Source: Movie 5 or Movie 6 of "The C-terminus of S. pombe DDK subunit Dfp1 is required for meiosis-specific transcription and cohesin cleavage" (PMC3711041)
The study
The authors use dfp1-r35, a fission yeast allele truncating the C-terminal zinc finger of Dfp1, the regulatory subunit of the Hsk1 (Cdc7) kinase, to ask what this region does in meiosis.

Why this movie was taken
It belongs to a live-imaging set comparing chromosome segregation and spore formation in wild type and mutants. The genotype is a double mutant: dfp1-r35 rec12Δ if Movie 5 (rec12Δ cells cannot make programmed meiotic DNA breaks), or dfp1-r35 rec8Δ if Movie 6 (rec8Δ cells lack the meiotic cohesin). Mated cells lie on an agarose pad at 25°C. Yellow is LacI-GFP, which binds a lacO array at lys1, near centromere I, on only one of the two chromosome I homologues. Fluorescence (maximum projection of nine z sections, 0.5 µm apart) is merged with transmitted light in a single panel. The printed clock runs from 24 min to about 10 h, about 8 min per frame. Scale bar 10 µm.

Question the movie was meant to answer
How does the marked chromosome I behave through meiosis in this double mutant, and what spores form?

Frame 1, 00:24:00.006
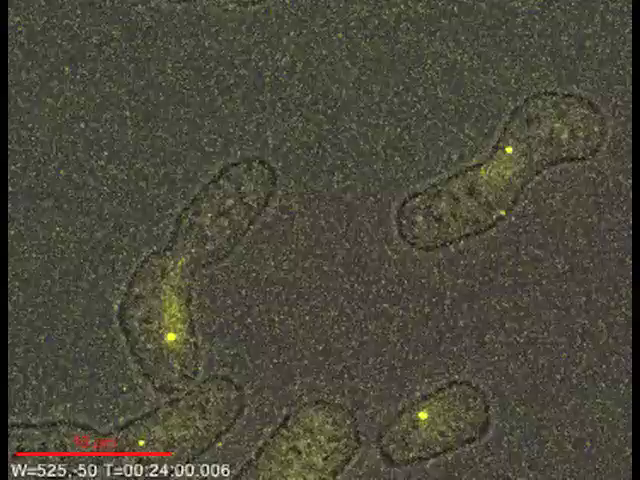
Each pair of mated fission yeast cells has fused into a zygote whose single diploid nucleus is to go through meiosis. In wild type, dynein on astral microtubules first sweeps this nucleus back and forth, led by the spindle pole body with the telomeres clustered there. This horsetail movement aligns homologues while Rec12 makes breaks for recombination. Rec8 cohesin holds sisters together, and separase cleaves it in two steps: on the arms at meiosis I, then at the centromeres at meiosis II. Four spores normally follow.

Hsk1–Dfp1 kinase helps fire replication origins, and the Dfp1 C-terminus is also needed for meiotic transcription and cohesin cleavage. The double mutant asks whether removing breaks (rec12Δ) or Rec8 (rec8Δ) changes the dfp1-r35 outcome. Because only one homologue carries lacO, its two sisters should stay together at a reductional meiosis I and part at an equational one.

The bent zygote is probably in horsetail stage: unbound LacI-GFP fills a nucleus drawn out over several micrometres and tapering toward the cell junction, with one lys1 focus, so the sisters are unreplicated or unresolved. The other zygote's nucleus is more compact, near the neck, with one focus at its edge; a fainter dot at the cell margin is unexplained. Neither nucleus has divided.

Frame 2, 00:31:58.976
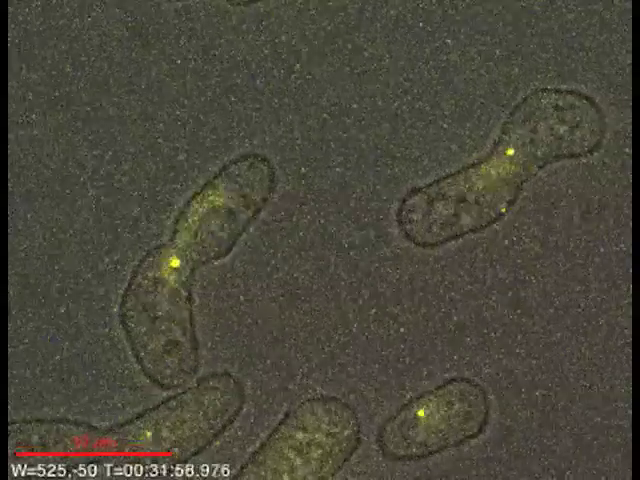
Horsetail movement in the bent zygote is now well supported: the nucleus has swept out of one mating partner's half, through the neck and into the other, and is still drawn out to about 7 µm. Dynein is probably pulling the spindle pole body and its clustered telomeres along astral microtubules, dragging the chromosomes behind. The lys1 focus fits this, having travelled nearly 5 µm to the neck while staying near the rear of the nucleus, where centromere-proximal chromatin is expected once telomeres lead. At 8 min per frame, a reversal in between could be missed. The double mutant therefore retains this motility, and the single focus shows no resolvable sister separation.

The other zygote's nucleus stays compact beside the neck with its focus almost unmoved, so it may be before or after horsetail stage, or caught at a similar point in a sweep. Its marginal dot persists, so it is not noise, but its origin remains unclear. Neither nucleus has divided.

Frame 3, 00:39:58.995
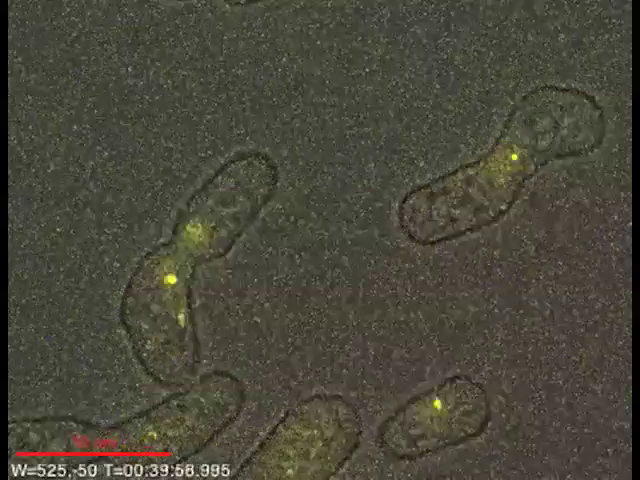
The nucleus of the bent zygote has reversed direction, which supports continuing horsetail movement: dynein is probably now pulling the spindle pole body back into the partner cell it had been leaving. The nucleus straddles the neck, its far end withdrawn to a rounded mass just beyond it and the opposite end drawn out to a taper. The lys1 focus moved only about 1 µm, no more than the focus in a nearby single cell, so the change in nuclear shape is the stronger evidence.

A fainter, elongated spot has appeared at the tapered tip, about 2.5 µm from the focus. It could be LacI-GFP concentrated in the narrow tip or a separated sister locus; one frame cannot decide, and the nucleus is undivided.

The other zygote's nucleus remains compact beside the neck with one focus, making vigorous horsetail movement there less likely. Its marginal dot has dimmed but still sits at the same place on the cell edge, so it is a fixed feature outside the moving nucleus and should not be counted as a lys1 locus.

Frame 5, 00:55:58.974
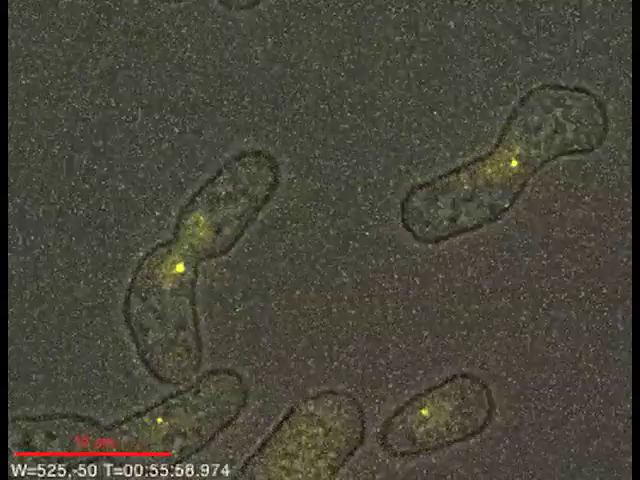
The bent zygote's nucleus has withdrawn its long taper and settled across the neck. Dynein pulling has therefore probably eased or paused, perhaps as horsetail movement ends, though fast sweeps within the 8 min gaps could be missed. The retraction was complete by about 48 min, and the nucleus then barely changed, about 5 µm long with a lobe on each side of the neck. Squeezing through the neck could explain this shape, so it is not evidence of division.

The elongated tip spot vanished with the taper, which favours LacI-GFP crowded into a narrow tip over lasting sister separation, although separated sisters could have come back together. One lys1 focus remains.

The other zygote's nucleus is now drawn out along its partner cell, so calling it inactive was premature: it may be entering weak horsetail movement. Its single focus stayed at the neck end, shifting only about 1 µm out and back, no more than the focus in the neighbouring single cell. Neither nucleus has divided.

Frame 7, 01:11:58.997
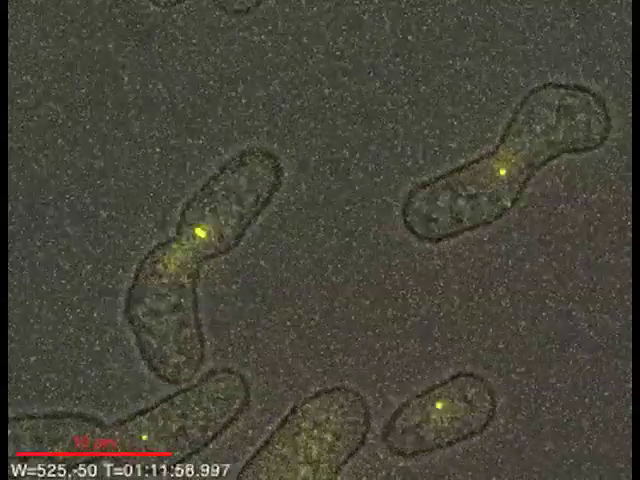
The bent zygote's nucleus is still being moved, so my suggestion that horsetail movement was ending looks premature. At 1:04 the nucleus reached into one partner cell with the lys1 focus behind it, just across the neck. By 1:12 the focus had passed back through the neck by about 3 µm, and most of the unbound LacI-GFP lay on the opposite side. The swap fits another reversal, with dynein probably hauling the telomere-led end back. The 3 µm step clearly exceeds the roughly 1 µm drift in the neighbouring single cell.

The focus is now slightly elongated, under 1 µm long. Loosely paired sisters could cause this, but so could chromatin moving during the z-series, so it is not yet separation.

The other zygote's nucleus has retracted its extension over 16 min and lies compact at the neck, now mostly on the neck side of its focus. This supports weak, intermittent movement, although the focus itself moved only about 1 µm. Neither nucleus has divided.

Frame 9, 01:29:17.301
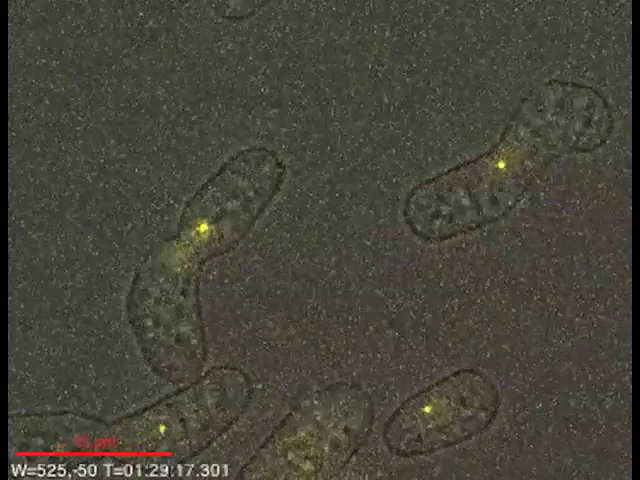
Both zygotes now look to be in horsetail stage. In the second zygote, the lys1 focus crossed the neck by about 2 µm into its rounded partner cell by 1:21, with the unbound LacI-GFP trailing behind it, then returned by 1:29 with most of the nucleus on its other side. That swap of ends resembles the reversals in the bent zygote and exceeds the roughly 0.7 µm drift in the neighbouring single cell, so I undersold this nucleus as only weakly moving. Dynein is the probable driver, though nuclear rotation could also swap the ends.

The bent zygote's nucleus drew in around the neck, then stretched across it again. Its focus went about 1.2 µm toward the neck and back, a modest shift, so the change in nuclear shape is the stronger sign of pulling. The focus is compact again, so its brief elongation was not lasting sister separation. Each nucleus remains undivided with one focus, placing both before anaphase I.

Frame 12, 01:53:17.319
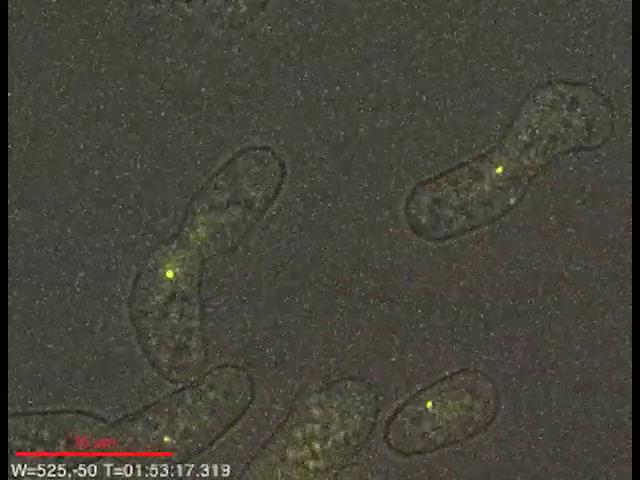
The bent zygote's nucleus is still being moved. Its lys1 focus travelled about 3.5 µm through the neck into the other partner cell by 1:45, then stayed put, while most of the unbound LacI-GFP ended up on the opposite side of the focus. Another dynein-driven reversal is the likeliest cause.

By 1:53 the nucleus has stretched and thinned across the neck, with the LacI-GFP in two patches joined by weak signal and the single focus in one of them. A horsetail nucleus squeezed by the neck would look like this, as it did around 0:56, but so might early anaphase I with both sisters going to one side. Lasting separation of the patches would decide.

The second zygote's focus stayed at the neck, shifting under 1 µm as its diffuse signal faded. The neighbouring single cell's focus jumped about 2 µm across its nucleus and back, so my case that the second zygote's 2 µm step at 1:21 exceeded background movement is weaker than I claimed.

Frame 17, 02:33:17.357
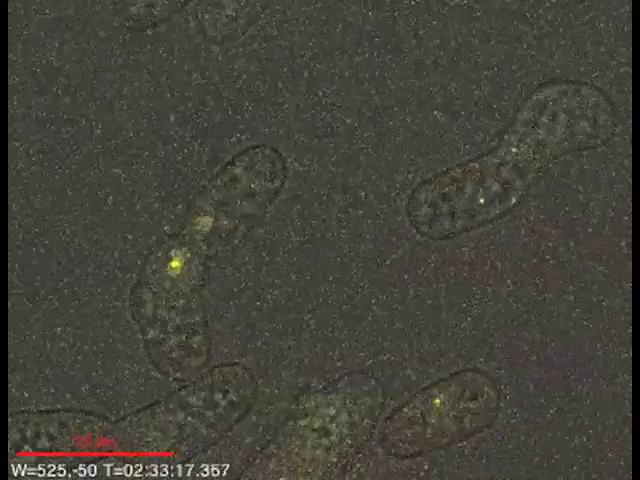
The bent zygote has probably completed anaphase I, with both lys1 sisters going to one pole. The divided LacI-GFP signal seen at 1:53 became two well-separated masses by 2:09, about 6.5 µm apart across the neck. They drew back to about 3 µm by 2:33, as rounded bodies that have not rejoined, with the only focus in one. A spindle probably pushed them apart and then disassembled. The focus was briefly stretched at 2:01 but compact again by 2:09, so the sister centromeres appear to have moved together, as in reductional division. The unmarked homologue is invisible, so its fate is unknown.

The second zygote is now pulling its sisters apart. Its single bright focus was near the neck until 2:17; at 2:25 two dim dots lay about 2.6 µm apart, and by 2:33 about 3.8 µm apart, one at the neck and one deep in the longer partner. Diffuse LacI-GFP also extends across the neck, so this is probably anaphase I with the sisters attached to opposite poles. The single cell's focus also faded at 2:25, so the dimming is partly focus loss, but focus loss cannot separate two dots.

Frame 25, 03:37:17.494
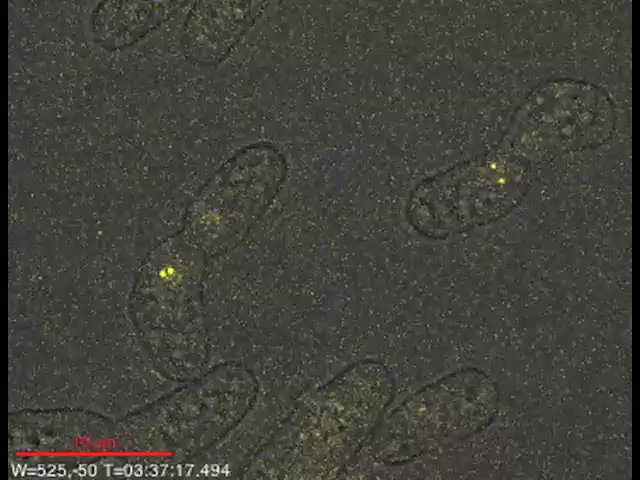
The bent zygote's two sister lys1 loci have come slightly apart without leaving their nucleus, as expected if arm cohesion is gone while something still holds the sisters near the centromere. A double or stretched dot, up to about 0.5 µm, recurs from 2:41, merges at 3:21–3:29 and reopens by 3:37, so this is loosened pairing rather than segregation. The unmarked nucleus remains across the neck, now about 4.5 µm away. Nearly 90 minutes after the masses were first seen apart, no second division is visible; in the study's wild-type movie one zygote parted its sisters about 65 min after meiosis I, so meiosis II is probably late here.

In the second zygote, the sisters pulled 3.8 µm apart at 2:33 are drawing back together. Only the dot at the neck was clear at 2:41–2:49, but both were visible again at 2:57, about 1.8 µm apart until 3:13, and 1 µm apart by 3:37, in one diffuse nucleus on one side of the neck. A faint LacI-GFP patch about 3 µm away across the neck is probably the second nucleus. A residual tether recoiling as the spindle disassembled would explain this. In other work, sister centromeres split transiently in metaphase I more often without Rec12 (PMC8061696).

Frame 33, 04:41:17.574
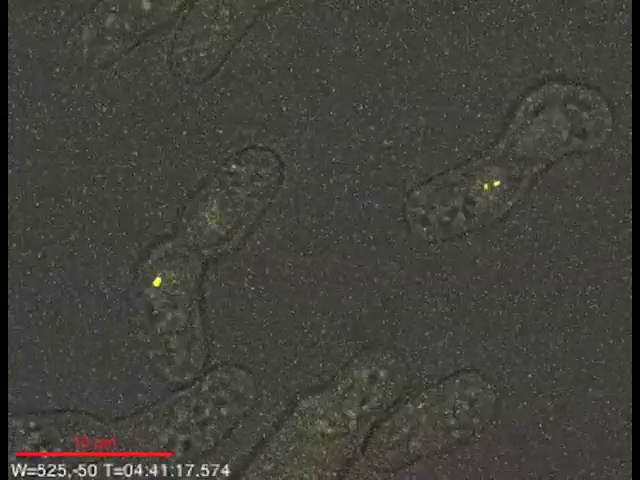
The bent zygote appears stalled between its two meiotic divisions. Its sister lys1 loci sat about 0.5–0.7 µm apart until 4:01, then merged by 4:09 and stayed as one focus, slightly elongated at 4:41. This reversible opening supports loosened arms with something still tethering the sisters near the centromere, although sisters aligned in depth would also look merged. The focus now lies at one side of its nucleus, and the unmarked nucleus remains separate across the neck. About 2.5 h after these masses parted, neither has visibly divided again, strengthening the case for delay or arrest before anaphase II.

The second zygote's sisters stay resolved but closed from about 1.1 to 0.7 µm, turning and drifting together away from the neck. That is unlike anaphase, and fits free movement within one nucleus.

In other work, rec8Δ often splits sisters at meiosis I, so the bent zygote's apparent reductional division fits rec12Δ better, but one cell cannot identify the genotype. No spores are recognisable.

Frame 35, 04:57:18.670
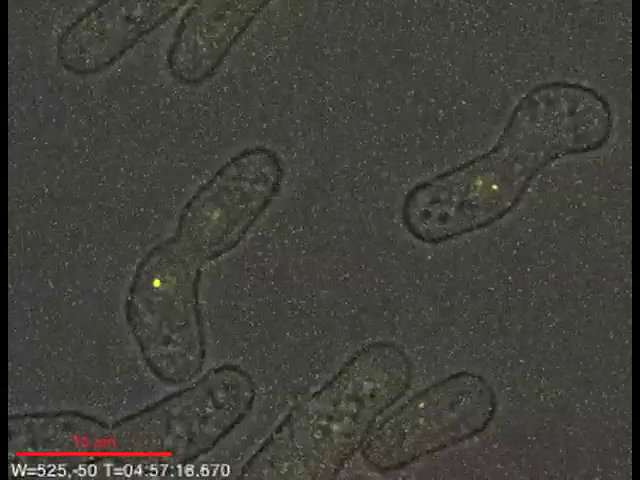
The bent zygote remains stalled between divisions: its marked nucleus still carries both lys1 sisters as one focus, now round and nearly stationary, while the unmarked nucleus persists across the neck. The slight elongation at 4:41 was gone by 4:49, so it was not the start of anaphase II. The sisters are probably still tethered near the centromere, although the kinase defect could also delay meiosis II itself, and this marker cannot separate those causes.

The second zygote's sisters drew in to about 0.5 µm by 4:49. By 4:57 only one sharp focus remained, beside fainter signal up to 1 µm away. The focal plane changed at that frame, and a dim dot reappeared in a neighbouring single cell, so the second sister may simply have dimmed. Neither rejoining nor segregation is established.

Both zygotes now show clear outlines but no spore walls. The second zygote's small dark bodies, under about 1 µm, are probably vacuoles or lipid droplets, too small for normal spores.

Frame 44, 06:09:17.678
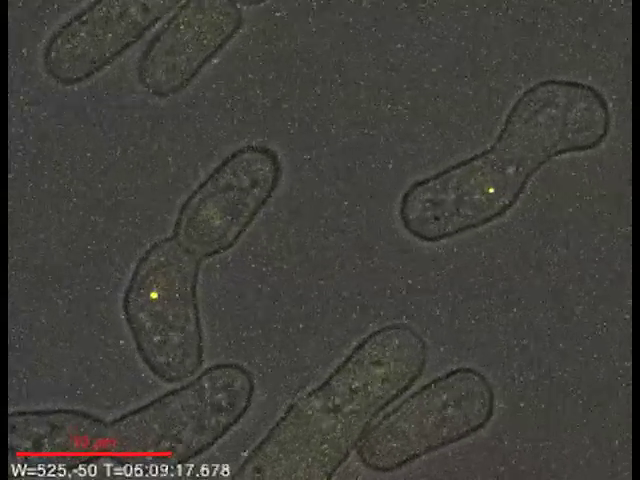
The bent zygote still holds both lys1 sisters together four hours after its masses parted, against about 65 min between divisions in a zygote of the study's wild-type movie, so arrest before anaphase II is now likelier than simple delay. Its single focus drifted by only about 1 µm, and the unmarked nucleus stays undivided across the neck. Retained centromeric cohesion or failure to start meiosis II would look the same.

The sisters of the second zygote had not rejoined at 4:57: two foci were clear again from 5:05 to 5:53, about 0.8–1.4 µm apart, so the second had probably only dimmed. It is barely visible at 6:01 and lost at 6:09, where one focus remains at the brighter sister's place. Fading or focus loss explains that best; nothing shows a sister moving to a pole.

A rounded boundary has become clearer around the bent zygote's unmarked nucleus. It could be an early spore wall or septum-like closure at the neck, but it could also be the nuclear or cell outline coming into focus. No refractile spores are recognisable.

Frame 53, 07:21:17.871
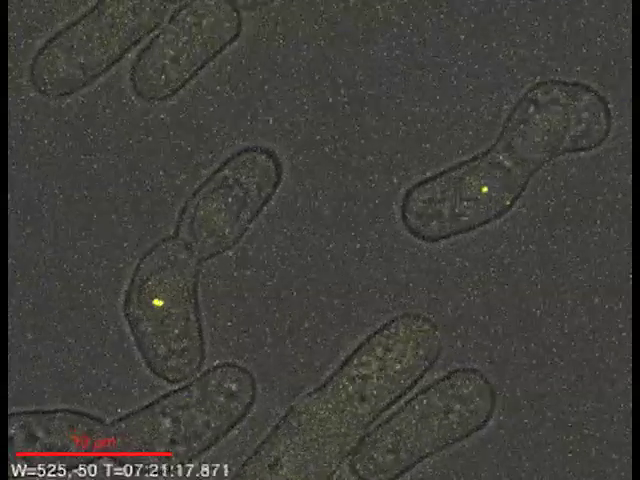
The bent zygote may be starting to package its nuclei without a second division. An inner oval contour, detached from the outer cell wall, has surrounded its unmarked nucleus since about 6:49 and encloses the diffuse LacI-GFP. That makes a forming spore membrane or wall likelier than the cell outline I considered earlier, although focus still affects its clarity and it is not yet refractile. In the study's dfp1-r35 movie, a similar large oval encloses one unsplit focus. In other work, loss of the related Spo4–Spo6 kinase gives two-spored asci when meiosis II fails, so a similar outcome is possible here.

The bent zygote's sister lys1 loci shared one focus, at most slightly stretched, until 7:13 and opened to about 0.4 µm at 7:21. This is within their earlier reversible range, so it shows loose pairing rather than anaphase II.

The second zygote's bright focus drifted only about 0.4 µm. Its dim sister locus reappears about 1.2 µm away at 6:25–6:41 and about 0.8 µm away at 7:05–7:13, so the pair stays within one nucleus. A rounded contour about 3–4 µm across has become clearer in its rounded partner, where the second nucleus probably lies; that size fits a nucleus or large spore envelope better than a vacuole.

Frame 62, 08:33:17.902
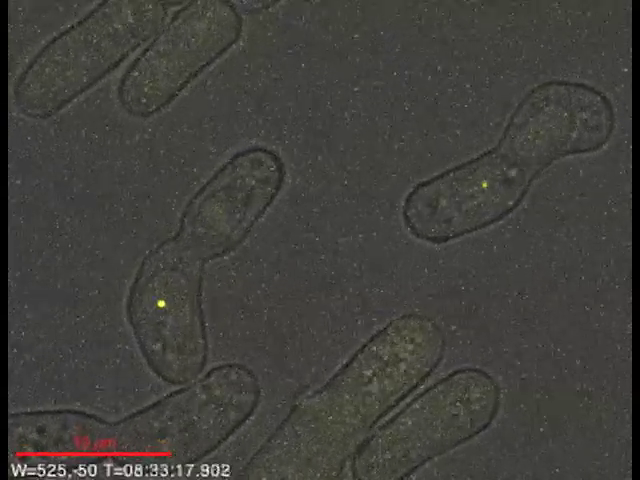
The bent zygote remains arrested after one nuclear division. Its sister lys1 loci closed by 7:37, parted again by about 0.4 µm at 7:45, then appeared as one round focus from 7:53 to 8:33, with almost no movement relative to the cell. Such brief opening and closing fits chromatin motion in loosely paired, still tethered sisters. The unmarked nucleus keeps its diffuse LacI-GFP across the neck more than six hours after the masses separated, so continued slow progress into meiosis II now looks unlikely.

Both zygotes may be packaging two nuclei each. The contour around the bent zygote's unmarked nucleus, about 5 µm long, persists, and a fainter one now surrounds the marked nucleus. In the second zygote, an oval about 4 µm long fills the neck side of the rounded partner and a fainter one surrounds the lys1 focus. Their size and persistence fit spore envelopes formed after a single division, but none has thickened or become refractile, so stalled envelopes or nuclear outlines remain possible.

The second zygote's focus stays in place but is dimmer at 8:33, probably from bleaching or focus. Rounded bodies about 1 µm across are probably vacuoles, too small for normal spores.

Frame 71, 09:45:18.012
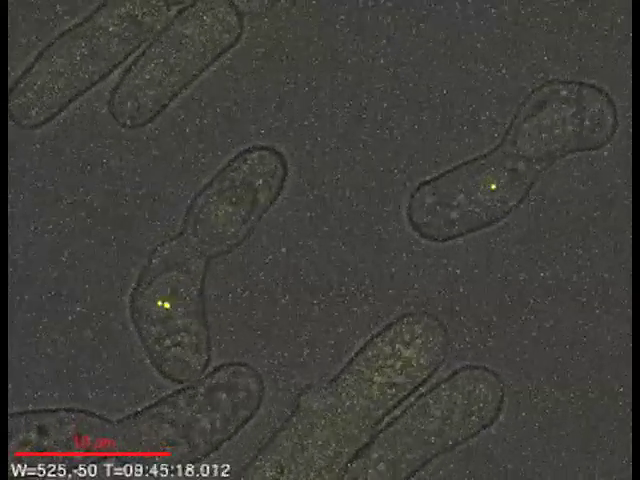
The bent zygote's sister lys1 loci have loosened again without segregating. Their shared focus was nearly round until about 9:13 apart from a brief stretch at 8:49, lengthened over 9:21–9:37 and was two dots about 0.5 µm apart by 9:45. This opening is within the earlier reversible range and leaves both sisters in the same part of the cell. Chromatin motion with a tether near the centromere explains it better than anaphase II, though its start cannot be excluded from the last frame alone.

The second zygote's sisters are now close as well: two similarly bright foci, about 0.3–0.6 µm apart, were visible from 8:41 to 9:05 and at 9:13–9:29 before one remained at 9:45. Having been 3.8 µm apart at 2:33, they have come back to lie side by side in one nucleus.

Rounded contours now border both nuclei of the bent zygote, and an oval still fills the neck side of the second zygote's rounded partner. Two thin spore envelopes per zygote would fit packaging without meiosis II, but none is refractile, so focus or nuclear outlines remain possible. No mature spores are recognisable.

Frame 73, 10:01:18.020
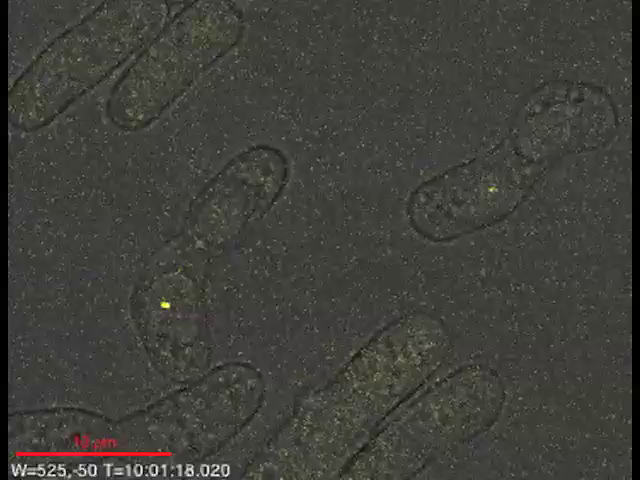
The bent zygote ends the movie still arrested after one nuclear division, with both sister lys1 loci in the same nucleus. The two dots seen at 9:45 had merged by 9:53 and remain one focus at 10:01, slightly elongated, so that opening was not the start of anaphase II. This last reversal again fits sisters loosened on the arms but probably tethered near the centromere. Whether retained cohesion or failure to start meiosis II causes the arrest stays open.

The second zygote's focus holds its place and dims at 10:01, when the focal plane shifts, so this says nothing about its sister locus.

Neither zygote has formed refractile spores by 10 h. Large inner contours were still present in both zygotes at 9:53 and lose clarity at 10:01 with the focus change; they suggest two thin spore envelopes each, but this is unproven. Across these two zygotes, segregation stops short of a visible meiosis II, with the marked sisters ending in one nucleus in both. This pattern fits dfp1-r35 rec12Δ, as in other work rec8Δ cells divide equationally at meiosis I (PMC10994779), but two zygotes cannot prove the genotype.

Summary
Dynein normally sweeps the zygote nucleus to align homologues, spindles then segregate them, and stepwise Rec8 cleavage first frees sister arms and then sister centromeres. The bent zygote's nucleus stretched and reversed across the neck from 0:24 to about 1:45, probably in horsetail movement. Its LacI-GFP split into two lasting masses by 2:09, about 6.5 µm apart, with the only lys1 focus in one: probable anaphase I with both sisters going together. From 2:41 to the end, those sisters repeatedly opened by about 0.4–0.7 µm and merged again, fitting loosened arms with a tether near the centromere. No second division appeared by 10:01.

The second zygote showed a weaker swing around 1:21. Its sisters pulled apart at 2:25 and were 3.8 µm apart at 2:33, probably in anaphase I, then drew back to 1.8 µm by 2:57 and 1 µm by 3:37 in one nucleus. They stayed within about 1.4 µm afterwards. A faint LacI-GFP patch across the neck at 3:29–3:53, and later a large oval there, suggest a second nucleus. Neither zygote formed refractile spores.

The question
The movie answers this partly. In the bent zygote, marked chromosome I sisters appear to segregate together at meiosis I (1:53–2:33) and then fail to part (3:37–10:01). In the second, the sisters are first stretched apart (2:25–2:33) but end in one nucleus. Both stop without a visible meiosis II for over seven hours, whereas in the study's wild-type movie one zygote parted its sisters about 65 min after meiosis I, and in its rec12Δ movie several zygotes had parted sisters within 2 h of clock time. The dfp1-r35 movie shows sisters kept together and large ovals, much like this one, so losing the second gene did not visibly restore meiosis II here. The order of the companion files makes this Movie 5, dfp1-r35 rec12Δ, and the reductional outcome agrees, since rec8Δ divides equationally (PMC10994779). Homologue segregation cannot be scored because one homologue is unmarked, and two zygotes give no frequencies.

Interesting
1. The second zygote's sisters parted by 3.8 µm and came back together. Sisters attached to opposite poles but still tethered could be stretched by the spindle and recoil as it disassembled; transient splitting of sister centromeres in metaphase I is more frequent without Rec12 (PMC8061696). Confidence in the parting and return is moderately high, in the cause low; label tubulin, spindle poles and a kinetochore protein.

2. Large inner contours, about 4–5 µm long, appeared around the nuclei of both zygotes, clearest from 6:49 onward, without a visible meiosis II. Spore envelope formation may be uncoupled from the second division, as the similar ovals in the dfp1-r35 movie suggest, but nuclear outlines remain possible. Confidence is moderate; image the forespore membrane with GFP-Psy1 and stain spore walls.

3. The unmated cell beside the zygotes lengthened from roughly 8 µm to at least 11 µm before running out of view, while the zygotes' outlines barely changed. The pad may support vegetative growth while mated cells remain committed to meiosis. Confidence in the growth is moderately high, but the commitment reading is tentative; compare zygotes on nitrogen-free and nitrogen-containing pads, following a meiotic reporter such as Mei4-GFP.

